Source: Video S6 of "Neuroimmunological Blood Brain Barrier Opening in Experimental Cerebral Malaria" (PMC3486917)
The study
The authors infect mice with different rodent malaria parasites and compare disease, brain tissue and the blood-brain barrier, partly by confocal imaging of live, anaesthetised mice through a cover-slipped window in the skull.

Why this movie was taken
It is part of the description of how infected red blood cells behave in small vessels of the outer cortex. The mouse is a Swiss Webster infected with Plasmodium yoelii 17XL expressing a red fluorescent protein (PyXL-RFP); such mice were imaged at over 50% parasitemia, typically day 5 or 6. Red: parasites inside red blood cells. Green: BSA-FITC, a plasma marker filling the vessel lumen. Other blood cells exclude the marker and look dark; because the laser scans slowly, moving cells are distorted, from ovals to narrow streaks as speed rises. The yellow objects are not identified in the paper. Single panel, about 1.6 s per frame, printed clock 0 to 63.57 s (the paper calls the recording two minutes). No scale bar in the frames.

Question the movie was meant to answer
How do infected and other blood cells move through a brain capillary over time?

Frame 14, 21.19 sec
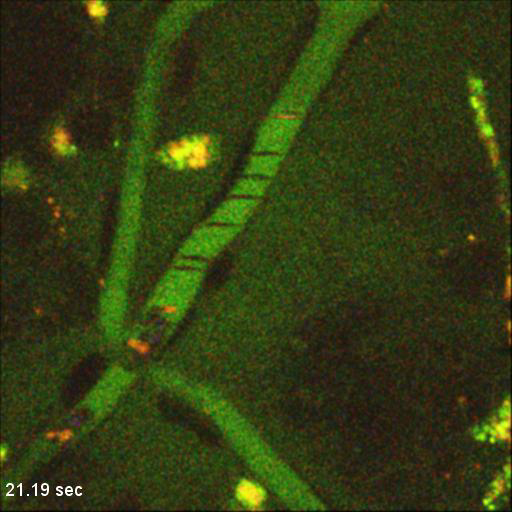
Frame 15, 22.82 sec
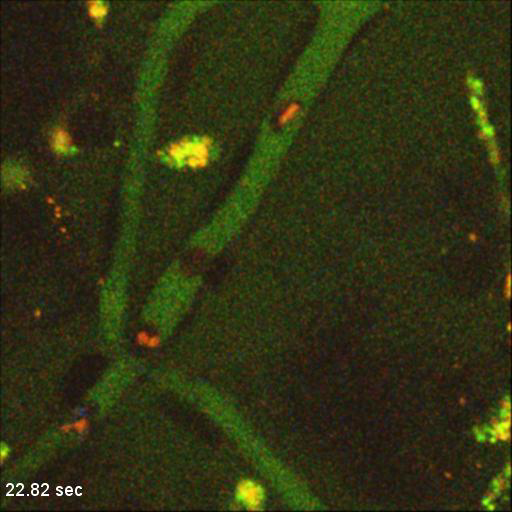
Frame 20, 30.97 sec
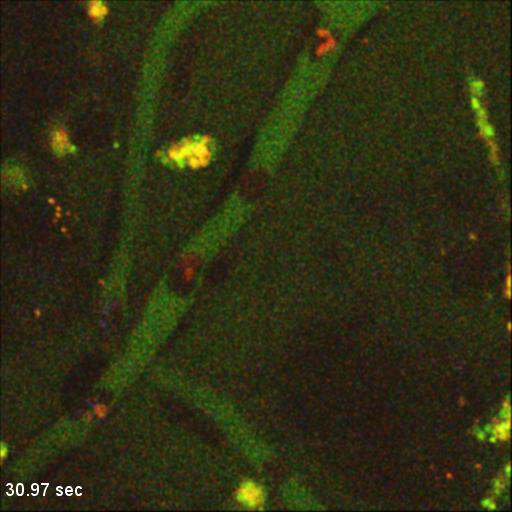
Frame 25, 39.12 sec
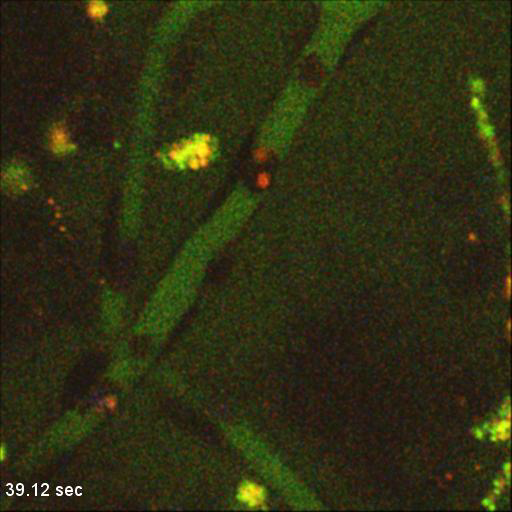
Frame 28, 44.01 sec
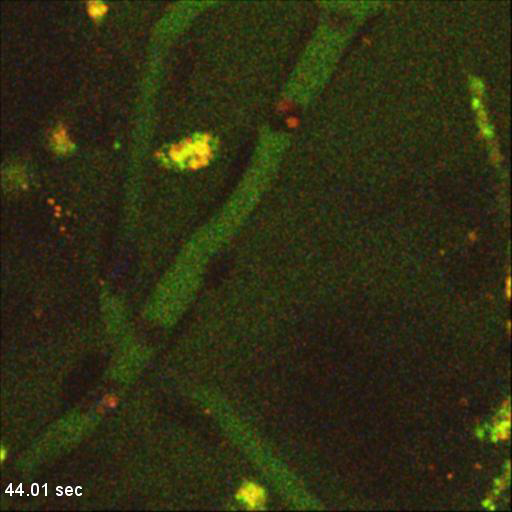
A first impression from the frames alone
Dark cells seem to fall into two classes, one with a faint third-channel tint. The marker-excluding cell midway along the wide limb looks dark with a trace of RFP. The companion of the held infected cell, the body that stops in the narrow limb, and one cell travelling in the slimmer branch instead carry a faint tint that neither RFP nor BSA-FITC explains. The background names no third label. Two of these cells sit in the branches that barely move. If the tint is real, they could be leukocytes, platelet clumps or cells with different reflectance, and the slow elements may not be infected red cells at all. The tint is seen but faint; cell identity is a guess.

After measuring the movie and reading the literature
Unlabelled blue signal marks some blood cells
A faint, undeclared blue signal really is present in three slow or stopped blood bodies of this malaria brain-vessel movie and absent from about four others, but what it marks is untested; reflected light from malaria pigment or the red cell itself is the likeliest source.

What cannot be tested comes first: the files hold no channel settings, labels or reflection control, and I ran no re-encoding control. So the identity of the blue signal and of the cells is inferred.

What is seen is solid for a small number. The movie's blue plane is nearly featureless except in a few blood bodies. All three that the first reader named carry it: the companion of the held infected cell, the body that stops in the narrow limb, and the cell in the slimmer branch. They are dim in red and green. In the two that stay put, the blue pattern recurs between frames. About four cells crossing the wide limb in the same seconds, including the dark one the reader named, are blank, with 1 of 43 segments positive. So two appearances exist in the slow spell.

They do not map simply onto slow and fast, or infected and uninfected. In the wide limb 34 of 96 fast streaks are also blue, against about 1% of plain-lumen windows, and one RFP-filled cell has a granular blue periphery. Fast RFP-positive streaks are no bluer than negative ones (3 of 7, 31 of 89). Some fast-streak blue may be colour leakage, since it grows with contrast. Positivity varies along the limb, but the comparison was chosen after seeing the data, and slow cells in the two richest stretches were 0 of 19 segments. Place alone therefore does not explain it.

Reflected light is still the likeliest source, at about 60%. In the same paper Fig S3B shows hemozoin reflection in blue in PyXL-infected vessels, in RFP-positive and RFP-negative cells, and the group's later paper names this reflection as a way of finding infected cells. Against it, the two slow RFP-positive cells in the wide limb lack blue and the rim is not a central pigment clump. Hoechst is disfavoured because none of four static dark ovals is blue, unlike nuclei in Videos S1 and S3. Platelet label is disfavoured by the discrete dots of Video S12. Leukocytes are not excluded; the paper itself leaves room for them.

The idea that the slow elements are not infected cells fails for the held cell, which keeps its RFP bodies, and is undecided for the other two.

No other opened movie gave a counted match. The legend omits the channel although its trace shows in Fig S2. The outcome is a caution: the dark cells are optically unlike one another, but this tint is not yet an identity marker.

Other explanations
1) Leukocytes carrying label, pigment or autofluorescence (about 14% for the stopped bodies). For: about four slow cells stay blank at places where others are blue; the narrow-limb body is a diffuse dark plug; the paper cannot exclude crawling leukocytes slowing flow in SW mice. Against: 34 of 96 fast streaks are blue, if real. No leukocyte label is declared.
2) Platelets with eFluor405-CD41 (about 10%). For: used in this study, blue in S12. Against: not declared here; S12 shows small discrete dots, here blue spreads through marker-excluding bodies and rims one infected cell.
3) Hoechst nuclei (about 6%). For: used in Figs S1 and S3C by legend. Against: 0 of 4 static dark ovals blue, while S1 and S3 movies show nuclei plainly.
4) Colour leakage as the whole story (about 10%). For: bright objects leak; blue in fast streaks tracks contrast. Against: the three bodies are dim in red and green, persist between frames (two tested), and deep-dark slow cells are blank; narrow streaks are less positive (3/14, 4/25) than long ones (18/35). Matching of absolute contrast was not measured.
5) Slow elements not infected cells: unlikely for 1 of 3 (held cell keeps RFP bodies in fr16-28), cannot tell for 2 of 3.

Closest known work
Nearest: PMC3486917 (source, opened), Fig S3B: blue hemozoin reflection in PyXL-infected vessels, in RFP-positive and RFP-negative cells. Same: parasite, plasma marker, granular blue in both kinds. Differs: a blocked larger vessel, signal declared and brighter. Left as new: only that an undeclared, weaker blue signal is present in some moving and stopped cells of Video S6.
PMC4256476 (opened by keyword): iRBC identified 'by fluorescent protein expression in the parasites or reflection of hemozoin'. Same: method. Differs: CBA/CaJ mice, focus on venule leukocytes.
PMC3078904 (search opening only): depolarised side scatter detects hemozoin in leukocytes and erythrocytes; flow cytometry.
PMC4102563 (search opening only): leukocyte behaviour in PbA brain vessels, labelled cells.

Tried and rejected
Random compression noise for the three bodies: rejected. RFP/FITC bleed-through for them: dim in red and green. Hoechst: static ovals blank. 'Blue marks only slow cells': 34 of 96 fast streaks are blue, some possibly by leakage. 'Blue depends only on place': rejected, slow cells are 0 of 19 segments in the two richest bins. Pigment tied to RFP: 3/7 against 31/89, no difference. S2 was a weak control, and the S7 speck search too noisy to count. Searches for red-cell reflectance in brain capillaries gave no direct match.

